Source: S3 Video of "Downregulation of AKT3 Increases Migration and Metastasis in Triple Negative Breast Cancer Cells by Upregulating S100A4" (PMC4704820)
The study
The authors use isoform-specific shRNAs, delivered by lentivirus, to lower one or two of the three AKT kinases (AKT1, AKT2, AKT3) in the human breast cancer line MDA-MB-231, and test what each isoform does in cell migration and metastasis.

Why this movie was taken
It is one of three scratch-assay videos, each comparing control cells with a different double knockdown. Left panel ("shRNA: SCR"): control cells carrying scrambled, non-target shRNA. Right panel ("shRNA: AKT 1,2"): cells with AKT1 and AKT2 both knocked down. A near-confluent layer was scraped with a 200 µl pipette tip, the medium was replaced, and cells were filmed at 37°C and 5% CO2. Images are greyscale transmitted light, with no fluorescent marker described. One image every 5 min, 170 frames; the partly cropped clock shows time of day, from about 18:05 to 08:10 the next morning (about 14 h). The white scale bar's value is not legible.

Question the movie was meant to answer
How do control cells and cells lacking AKT1 and AKT2 move after a scratch, and does their migration differ?

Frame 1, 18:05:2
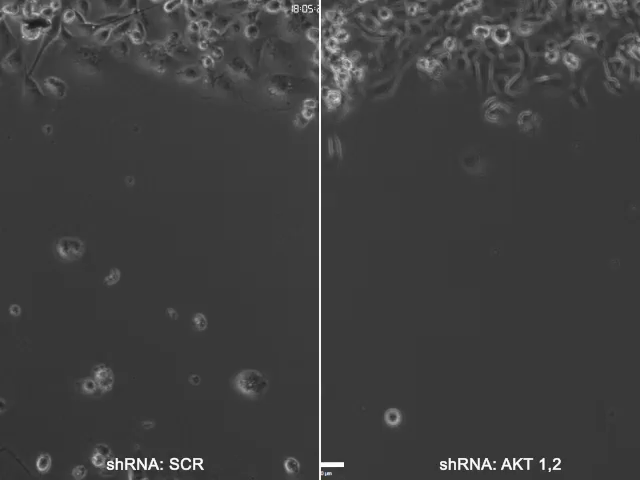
These are MDA-MB-231 cells, a mesenchymal breast cancer line known to have little E-cadherin, so a wound edge usually advances as loosely associated individuals rather than as a sealed sheet. To enter the gap, each cell must push out an actin-rich lamellipodium, grip the substrate through integrins and retract its rear. PI3K lipids recruit AKT to the membrane, where it influences this machinery as well as survival and growth, and its isoforms can have different or even opposing effects on motility. Knocking down AKT1 and AKT2 leaves AKT3 as the main remaining isoform, so the test is whether those cells still invade open space as controls do.

At this first time point the scratch has removed the layer and neither population has begun to fill the gap. Control cells at the margin include broad, flattened cells, a few drawn-out ones and bright, rounded ones; rounded cells or remnants, probably loosened by scraping, lie in the gap. Knockdown cells at their margin look narrower and more elongated, among rounded clusters, with an almost bare gap ahead. That shape difference could reflect AKT loss, but softer focus and local density may contribute, and one frame cannot reveal motility.

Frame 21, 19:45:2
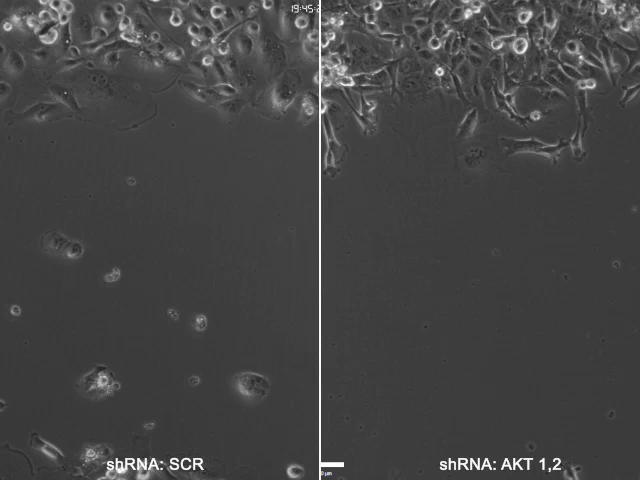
Both populations have begun invading the gap, so lowering AKT1 and AKT2 has not blocked protrusion or adhesion; AKT3, residual AKT1/2 or other pathways such as Rac signalling are probably sufficient. Many knockdown cells advance as narrow individuals: the most advanced, next to the control panel, extends a small ruffled front while staying elongated, and a rounded cell at the margin re-spreads within about half an hour, then sends out several protrusions. In sharp focus these spindles persist, so blur did not create them. The same margin also holds polygonal cells and one very large flattened cell spread alone ahead of the edge, so the knockdown does not abolish broad spreading. The single rounded cell in its gap drifts out of view by 19:05, so it was barely attached.

Control cells spread wide, thin lamellae, including one large curved sheet at the margin, and this front also moves forward only modestly. Some bodies lying in the control gap change shape while attached, so they are living cells rather than scraping remnants. The leading knockdown cells reach slightly further, but they also started further in, so a speed difference is not yet established.

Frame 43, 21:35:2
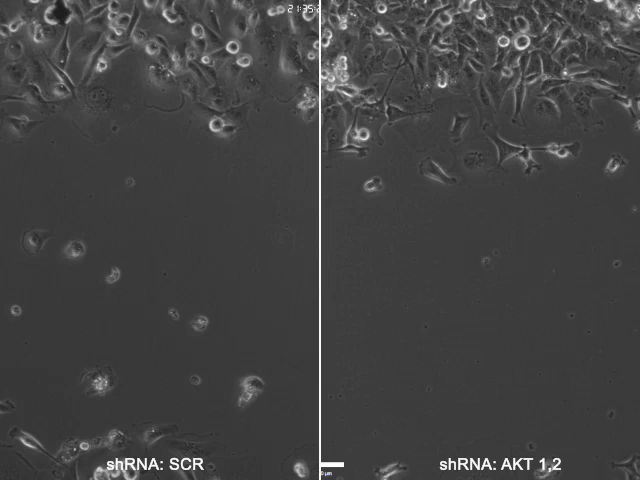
Knockdown cells are now detaching from the margin and entering the gap singly, so the remaining signalling supports full cycles of protrusion, grip and rear release. Several are free between about 20:20 and 20:50. The leading cell beside the control panel parts from its neighbour and crawls out as a spindle, then rounds, stalls and drifts slightly back, now looking two-lobed; that could be lost traction or early division. Another slides out, rounds briefly, re-spreads and repolarises with a broad front. Knockdown cells at the edge also divide: one is a sphere from 20:40, becomes two equal bodies by 21:10, and these start to flatten by 21:30. Lowering AKT1 and AKT2 has therefore not blocked mitosis, and some rounding here is mitotic.

The control margin facing them gains less ground. One cell fans a lamella into the gap, then pulls it in and rounds, from weak adhesion or mitotic entry, while the large flattened cell barely moves. Isolated control cells change shape but stay put, so adhesion alone does not make them travel. Knockdown cells now appear more dispersive, perhaps through AKT3 or release from AKT1 restraint, though looser cell contacts or clonal variation could also explain it.

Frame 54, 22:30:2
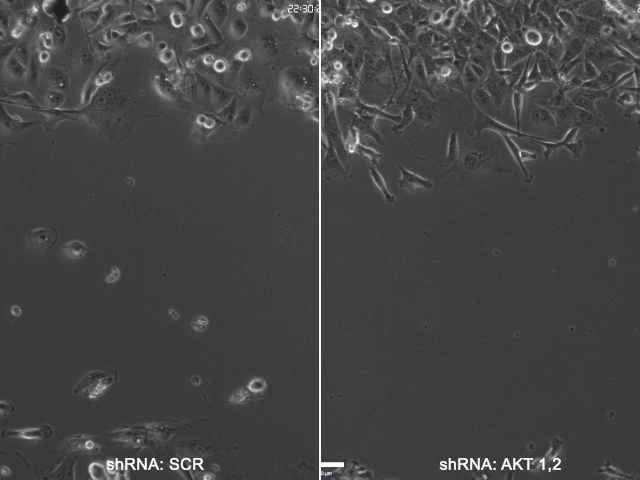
The knockdown cells recover from stalls and go on exploring, so with AKT1 and AKT2 lowered they can still rebuild traction and polarity. The two-lobed leading cell beside the control panel re-spreads within about 20-30 minutes into one spindle and edges deeper; it yields no second cell, so temporary loss of traction fits better than division. A sphere behind it is different: it lengthens at 21:40 and is two bodies by 21:45, which is division, so rounding has at least two causes here. The leader's neighbour turns, contracts and crawls mainly along the margin, while a larger cell pushes a broad process into the gap and another stretches into a long spindle. Motility is vigorous but weakly directed.

In the control margin, the cell that had rounded is single at 21:45 and two similar bodies by 21:50, with a thin lamella around them. This is mitosis, which requires loosened adhesion and so pauses migration. The large flattened cell fans out its lamella, spreading more than it travels. Most isolated controls stay put; one rounds into a bright sphere by 22:30. The difference still looks more like style and dispersal than proven speed.

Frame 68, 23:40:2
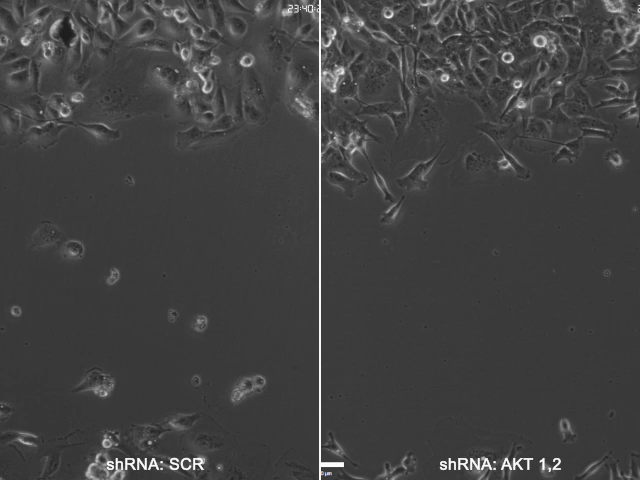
The knockdown cells keep cycling through retraction and re-polarisation, and each cycle can reset their direction. The leading spindle beside the control panel stretches, rounds by 22:55, re-spreads over the next half hour and ends as a spindle on a different axis, only slightly deeper. Its neighbour also rounds and re-spreads. Two such recoveries without visible daughters favour bursts of actomyosin contraction or weak adhesion over division. Behind the leader, another cell pulls out on a thin tail, so rear release may lag behind protrusion. From the opposite margin, a cell repeatedly rounds and elongates as it enters the gap, so the behaviour is not peculiar to one edge.

Control cells divide both in the gap and behind the edge. The isolated sphere stays round for about 40 minutes, is two bodies by 23:15, and both daughters flatten where they were born by 23:50; a cell can thus survive, divide and re-adhere alone without travelling. In the layer, another sphere elongates at 23:30 and becomes two joined bodies by 23:35. At the earlier division site a broad cell lies along the edge. The large flattened cell withdraws its lamella around 22:55, and a spindle beside it slides mostly along the edge. The knockdown remains more dispersive.

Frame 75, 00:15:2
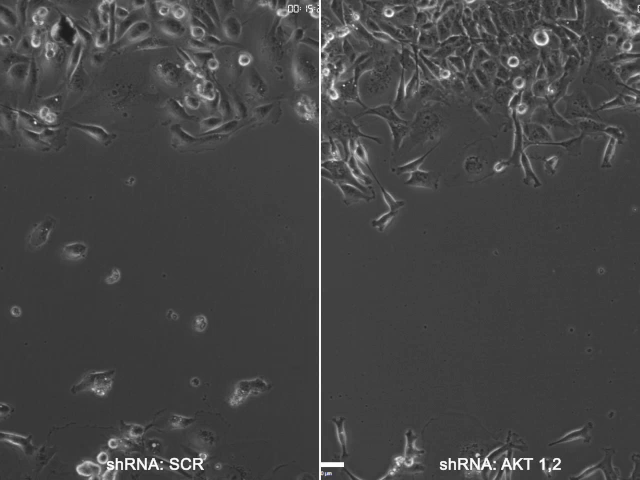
The knockdown cells are still cycling between contraction and spreading, and rear release now looks like one limit on their advance. The leader beside the control panel shortens by about 23:50, then re-spreads within some 15 minutes with a blunt, broader front, with no second cell and only a small gain. The follower reaches it and widens its front sideways at the contact, yet its long thin tail stays anchored in the margin. Persistent rear adhesions, or too little local Rho-driven contraction, could explain that. Further along, another cell pulls into a long process, and a rounded cell begins to re-spread. On the opposite margin, several spindles come into view and the rounded cell becomes a spindle without going deeper. A large flattened cell there holds a broad, very thin lamella at its front, so wide spreading is not confined to controls.

Control cells at the margin stay flattened along the edge and gain almost nothing. In the gap, one broad cell narrows while the two daughters of the recent division spread, all nearly in place: active cytoskeletons, little translocation.

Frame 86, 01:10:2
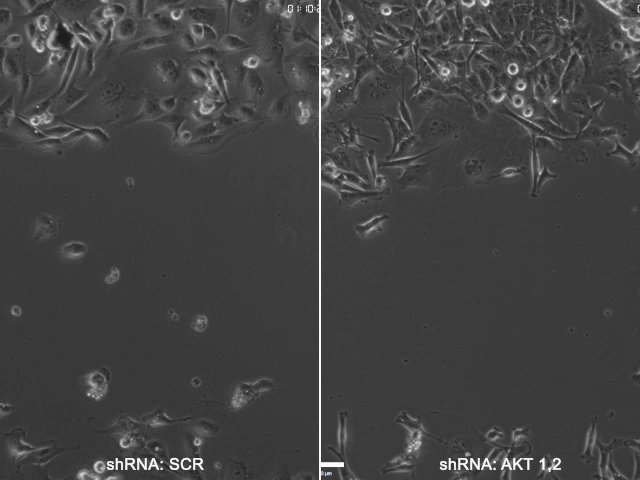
The knockdown population keeps dividing as well as migrating. At the margin behind the leader, a cell rounds by about 00:25 and becomes two similar adjacent bodies by 00:35, probably daughters; elongated cells then occupy that site. The leader and its follower now lie end to end and read as one spindle, with the follower's tail, reduced to a fine strand, still running back to the margin. They may be two cells in tight contact; it is also possible that the follower was a long process of the cell that rounded, left behind as it entered mitosis. The joined spindle contracts near 01:00, partly re-spreads and gains almost no ground. Farther along, a rounded cell becomes a spindle, and on the opposite margin one cell extends a broad front while another reorients, so cells are not moving as a coordinated stream.

Control cells hold a thin lamella along the margin with little net advance. In the gap, one control cell flattens and another contracts almost in place, again separating shape change from travel.

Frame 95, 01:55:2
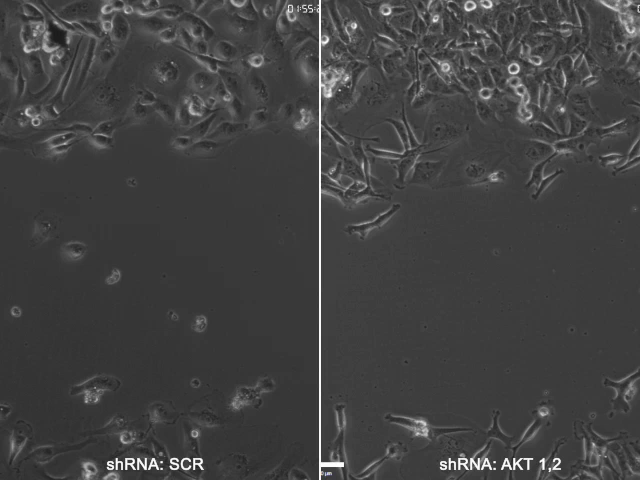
The knockdown cells are again polarising without settling on one leading end. The strand tethering the leading spindle to the margin disappears by about 01:25, and the spindle then lengthens, with a forked front at one end and a drawn-out process at the other. Its centre barely moves, so losing the tether did not release a forward run. If leader and follower are both in it, each is probably pulling its own way, although one cell with opposing protrusions would look the same. The paired spindles farther along tilt and shorten without going deeper, and a small spindle beside a flattened cell contracts into a compact body by 01:35. On the opposite margin, a cell swings round and stretches along the edge, another arrives from outside the view, and a third extends with a rounded tip. These arrivals narrow the knockdown gap by several percent within 45 minutes, so recruitment from the layer counts for more here than the stalled leader.

Control cells hold their margin, where one elongated cell shortens, and their gap narrows by only about one percent. In the gap, one re-spreads a broad lamella while another contracts into lobes, both nearly in place.

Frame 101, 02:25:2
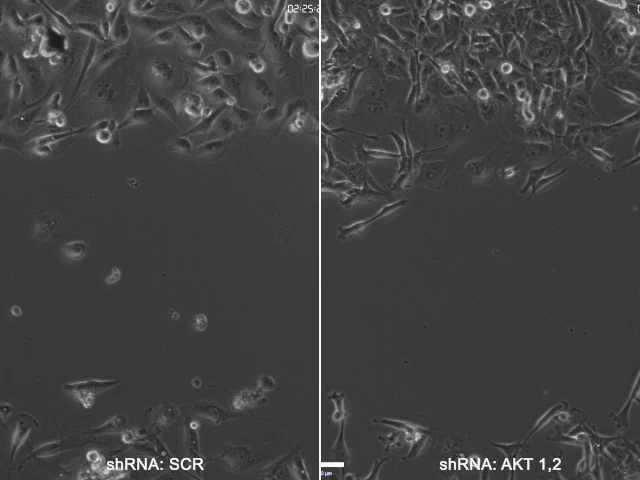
The leading knockdown spindle is still under tension at both ends without resolving it into travel. Beside the control panel it lengthens further, swaps its forked front for two blunt, spread ends and thins in the middle, so that two thicker bodies now lie end to end, yet its centre hardly shifts. Opposing traction fits, probably with separate adhesions at each end and perhaps between two cells rather than within one. The compact cell by the flattened margin cell stays contracted and slips a short way along the edge. On the opposite margin, one cell gains a little ground with a broadened tip, another draws out into a long spindle, and a three-armed cell sinks back toward its neighbours, so gains and losses nearly cancel.

At the control margin, an elongated cell rounds into a bright sphere within about 10 minutes and stays round to the end, with no daughters yet. Mitotic entry is likely, but detachment or contraction remains possible. In the gap, one control cell draws its broad lamella into a narrow, straight-edged shape almost in place, while the other isolated cells stay put. Neither gap visibly narrows.

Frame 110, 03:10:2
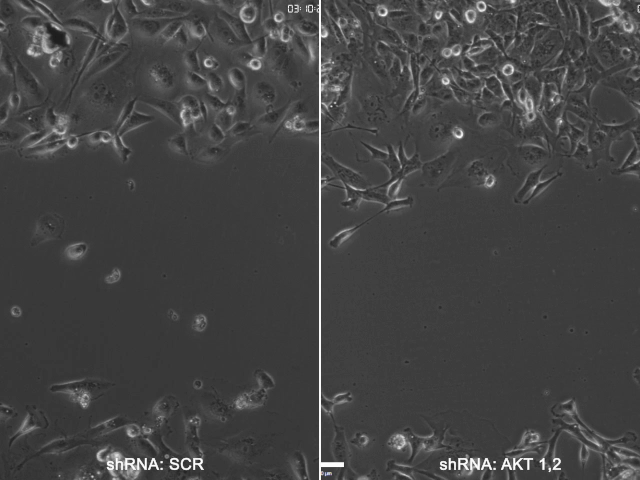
The knockdown cells now show how strongly contraction can redirect them. The leading spindle beside the control panel draws out into two separate bodies joined by a thinning strand, one moving deeper and one resting against the margin. Two cells pulling apart now fits better than one spindle, although a single cell being torn is possible. Behind it, a spindle contracts into a bright body near 02:55. By 03:05 a rounded cell sits where that spindle's long process had ended and the process is gone, suggesting that it recoiled towards that anchor, away from the gap. The compact margin cell re-spreads as a spindle, then rounds within about five minutes: faster than steady crawling, and consistent with adhesion loss under actomyosin tension. On the opposite margin, one cell fans out a lamella while a long spindle withdraws.

The rounded control cell divides: still one sphere at 02:25, it is two touching bodies by 02:30, and these lie flattened side by side along the edge by 03:10. It had been round for about half an hour, an ordinary mitotic pause. Beside the daughters, a narrow cell extends into the gap; isolated controls stay put.

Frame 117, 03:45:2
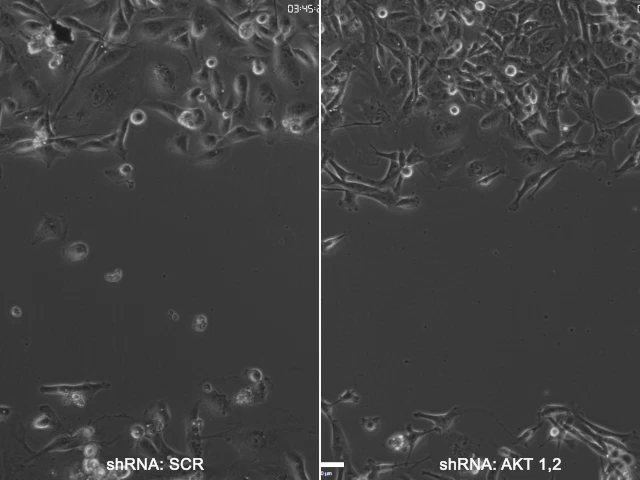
A control cell now leaves its margin alone, so solitary dispersal does not require loss of AKT1 and AKT2. The narrow cell noted earlier broadens its tip into the gap, then between about 03:25 and 03:35 its body slips free, with a thin lamella spread ahead of a small bright rear. Its front reaches a small fragment that has lain in the gap since scratching. By 03:45 it is clear of its neighbours: protrusion is followed by fast release, probably once traction exceeds the remaining contacts. Beside its exit point, another control cell draws in its arm and becomes a sphere by 03:35, probably entering mitosis, though no division is visible.

In the knockdown, the strand between the two leading bodies is only just visible at 03:30 and gone by 03:35. The deeper one, now free, moves sideways toward the control panel and gains no depth, so release again fails to produce a forward run. The compact margin cell re-spreads as a spindle while a nearby cell rounds by 03:25 and stays round. The cell that recoiled into the layer also remains spherical, although a contraction would usually relax sooner.

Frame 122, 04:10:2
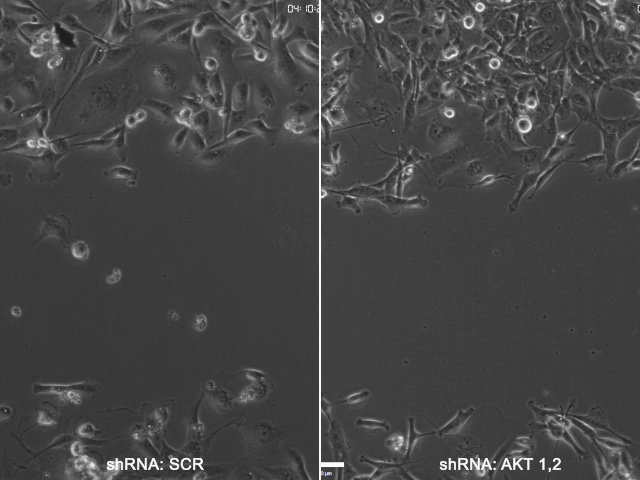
Cells complete division at both margins. In controls, the sphere beside the earlier exit point elongates by 03:50 and is two equal, touching bodies by 03:55, a step fast enough to be anaphase and cytokinesis. Both daughters are still round at 04:10, so adhesion lags behind division. In the knockdown, the cell that rounded at the margin about 25 minutes earlier becomes two small touching bodies by 03:50, which start to flatten by 04:10, probably also daughters. The solitary control cell spreads into a spindle parallel to the edge, so its release brought little further depth. In the gap, one isolated control cell rounds more tightly where it sits, while from the opposite control margin a cell stretches a long process to the isolated cells, starting to link them to the front.

In the knockdown, the deep cell rounds at 03:50 and slips sideways out of view by about 04:05, so its fate is unknown. Within the layer, a cell balls up into an unusually large sphere by 03:55 and stays round, probably entering mitosis. On the opposite margin, a lobed cell re-spreads as a spindle, a multi-armed cell resolves into one, and another shortens, trailing a thin tail. These cells repolarise readily, yet the gap hardly narrows.

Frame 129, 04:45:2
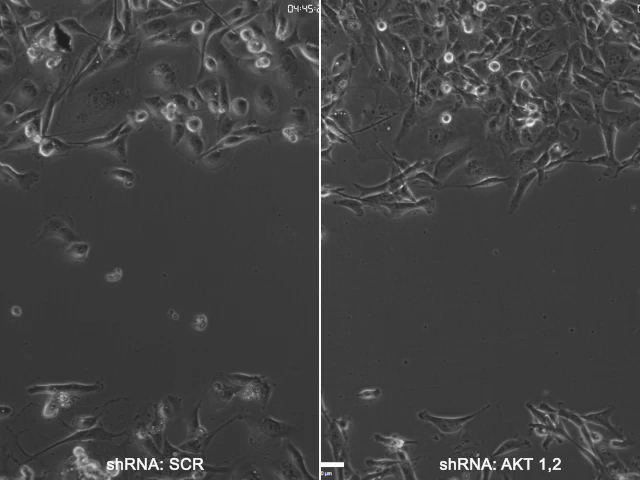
Cells in both populations are still dividing beside the wound, so mitotic rounding keeps taking some out of migration. Behind the control margin, a bright sphere becomes two touching bodies by about 04:45, probably daughters. At the earlier division site, one body stays rounded while the edge beside it flattens, consistent with uneven re-adhesion. In the knockdown layer, the unusually large sphere, round for about 25 minutes, abruptly becomes a cluster of three or more bright lobes at 04:20, still irregular 25 minutes later. A large, perhaps polyploid cell dividing in several directions would look like this; bipolar division with strong cortical blebbing, failed mitosis or apoptosis is also possible.

On the opposite knockdown margin, a spindle becomes a crescent stretched along the edge, probably held by adhesions at both tips. A nearby spindle shortens into a compact body by 04:35, and a long-armed cell contracts toward its neighbours, so tension again yields little advance.

Controls do much the same: two marginal cells draw in and round by 04:45, while the isolated rounded cell re-spreads in place, showing that its rounding was reversible. Neither gap visibly narrows.

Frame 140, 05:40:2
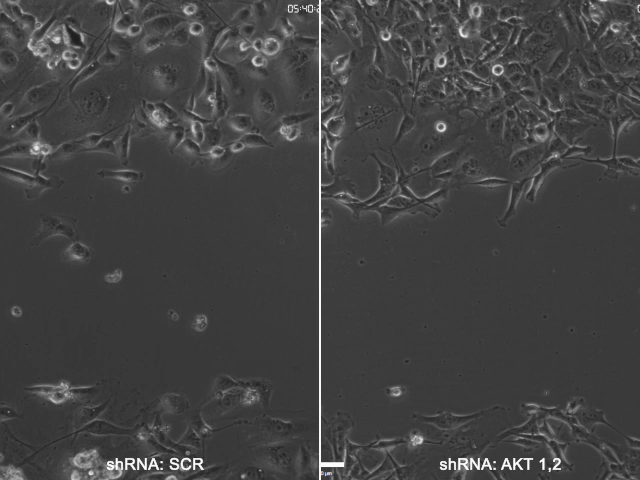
Control cells are putting much of their activity at the margin into division, which competes with migration. One bright sphere becomes two touching bodies by about 05:05, and an elongated edge cell shortens and resolves into two by 05:20, probably daughters. A third sphere is carried about five cell diameters back into the layer, mostly between 05:05 and 05:20, then elongates at 05:30 and is two bodies by 05:35, so it was a mitotic cell. That is too fast for ordinary crawling; it was probably reeled in along a retraction fibre or a neighbour's process as its edge adhesions let go. The solitary control cell re-extends as a spindle parallel to the edge and sheds the gap fragment it had been touching.

Knockdown cells instead push several spindles slightly further in: two neighbouring cells lengthen into the gap, and the cluster beside the control panel spreads its fronts. On the opposite margin, the small leader rounds, then slides sideways, and the crescent straightens along the edge. The lobed cluster in the layer loses its bright lobes as flatter cells appear at its site, which favours re-spreading over death, though crowding hides its outcome. Both gaps remain wide.

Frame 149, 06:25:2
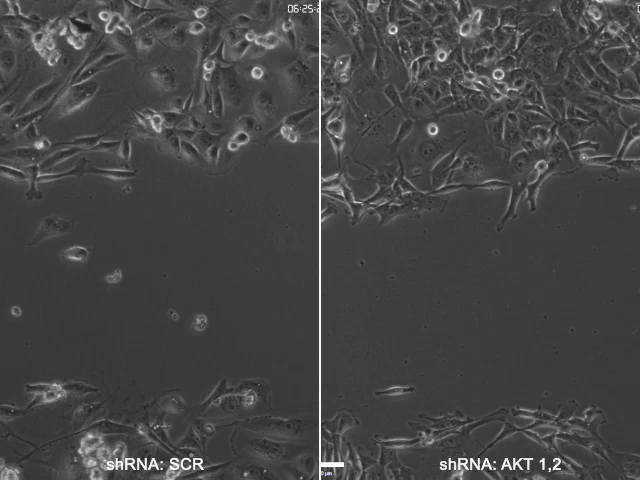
Cells in both populations are aligning along the wound edge and linking up rather than advancing. A control cell at the margin stretches sideways after about 05:55 and meets the solitary spindle with a broad, ruffled tip by 06:15-06:25. The spindle hardly moves, so a neighbour has ended its isolation; contact guidance may favour such chains even where E-cadherin is low. Behind them, a very flattened control cell draws in over half an hour to a narrower, tapered body, probably by actomyosin contraction and remodelled adhesions. The bright pair at the edge is not clearly a new division: a spindle beside the earlier bodies rounds by 05:55 and seems to join one. In the gap, two control cells lose contact but stay put.

In the knockdown, the small leader on the opposite margin re-spreads as a spindle without going deeper, while margin cells lengthen into a nearly continuous strand. One leading spindle edges slightly further in; its neighbour contracts. Neither gap closes appreciably.

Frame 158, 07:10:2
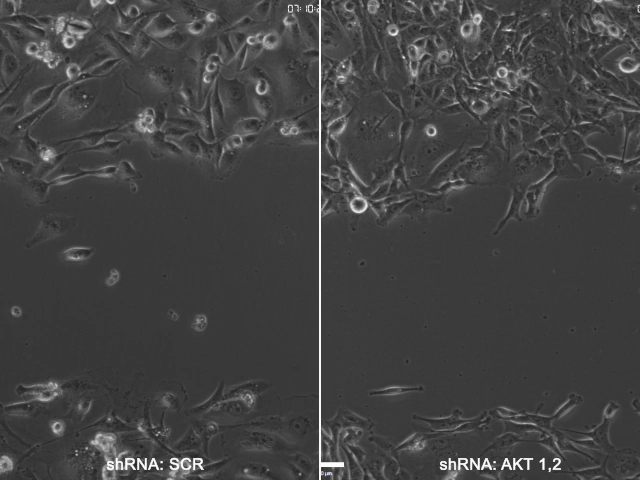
Cells at the control margin are exchanging partners within the chain, not extending it into the gap. An upright edge cell reaches down to the chain by about 06:40, lets go of the layer between 06:55 and 07:05, and becomes a triangular cell at its end while the spindle there shortens. New traction on neighbours or substrate probably outpulled its old attachments. At the other end, a cell opens a broad fan into the gap with little travel. The bright bodies farther along become three by 06:35-06:40, suggesting another division, then partly flatten. Two other edge bodies stay bright and lobed; blebbing from stress or early apoptosis is possible.

In the knockdown, the long strand along the margin withdraws by 07:05, probably losing its grip, yet the leading cell gains no depth. A large sphere then sits beside the control panel, perhaps entering mitosis. On the opposite margin, two cells push blunt-tipped processes slightly inward, and the small leader lengthens in place. Both gaps stay wide.

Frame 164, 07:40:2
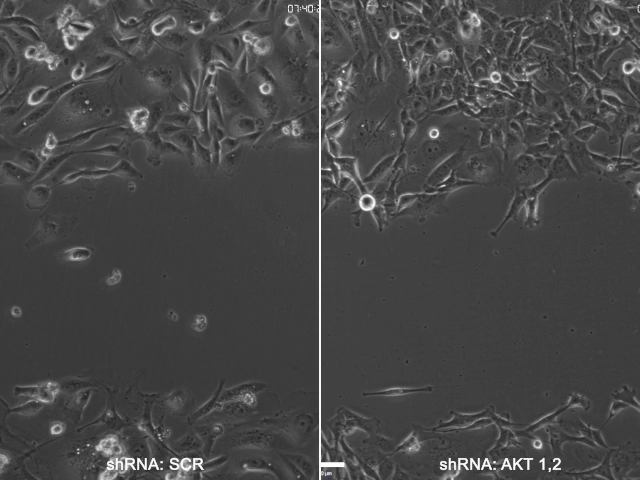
Control cells are still dividing behind the wound while the edge cells barely travel. A flattened cell deep in the layer rounds by about 07:20, stays spherical, then is elongated with a waist at 07:40, probably anaphase or early cytokinesis; a second cell nearer the edge has become a bright oval at the same time. The cell that had opened a broad fan at the end of the marginal chain draws it in and becomes a compact oval, so that protrusion was not stabilised into an advance. In the gap, one control cell flattens and its neighbour thickens, both in place.

In the knockdown, the large marginal sphere has stayed round for about 45 minutes, shifting slightly along the edge without dividing. That is about as long as the isolated control cell rounded before it divided, so ordinary mitosis fits, but detachment remains possible. The small cell that recoiled into the layer is a different case: still spherical more than four hours later, too long for a normal mitosis, so it is probably arrested, dying or unable to re-attach. On the opposite margin, two cells broaden their tips into ruffled fronts with only slight gain, and the small leader lengthens at both ends without moving its centre, again suggesting balanced opposing traction. Neither gap narrows appreciably.

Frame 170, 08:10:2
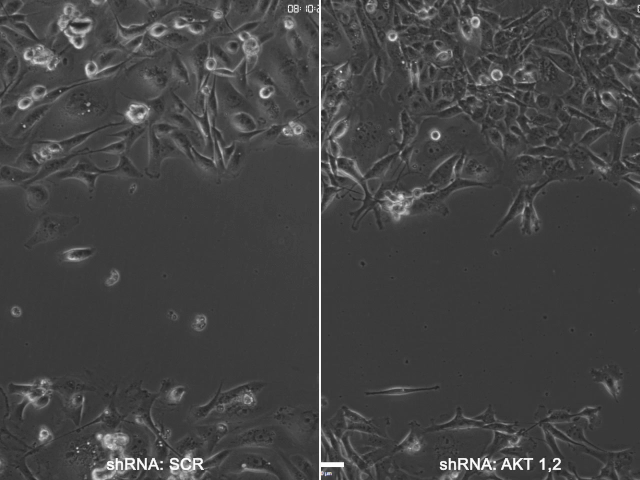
Knockdown cells can still break away singly at the end of the recording. On the margin opposite the leaders, a ruffled-tip cell pulls in by about 07:55, is free by 08:00, then fans a broad front ahead of a narrow rear, a rapid release probably driven by contraction. The small spindle's opposing ends still yield little travel, and a neighbour's broad tip partly withdraws. Beside the control panel, the large sphere turns oval at 07:50, then shifts off the star-shaped cells beneath and becomes lobed beside a second rounded cell. Division with strong blebbing or in several directions fits, but death is possible and daughters are not resolved. The recoiled cell is still round after five hours.

In controls, the waisted cell and the oval nearer the edge are each two bodies by about 07:45, confirming two divisions. The marginal chain pulls away from the oval at its end, and edge cells extend only short points.

Over nearly 14 h both gaps have lost about a third of their open area and remain open. AKT1/2 depletion has clearly not abolished motility: these cells often look narrower and more exploratory, but unsteady direction limits advance, and their closure matches that of controls here. Density, clone and uncounted tracks still leave speed unproven.

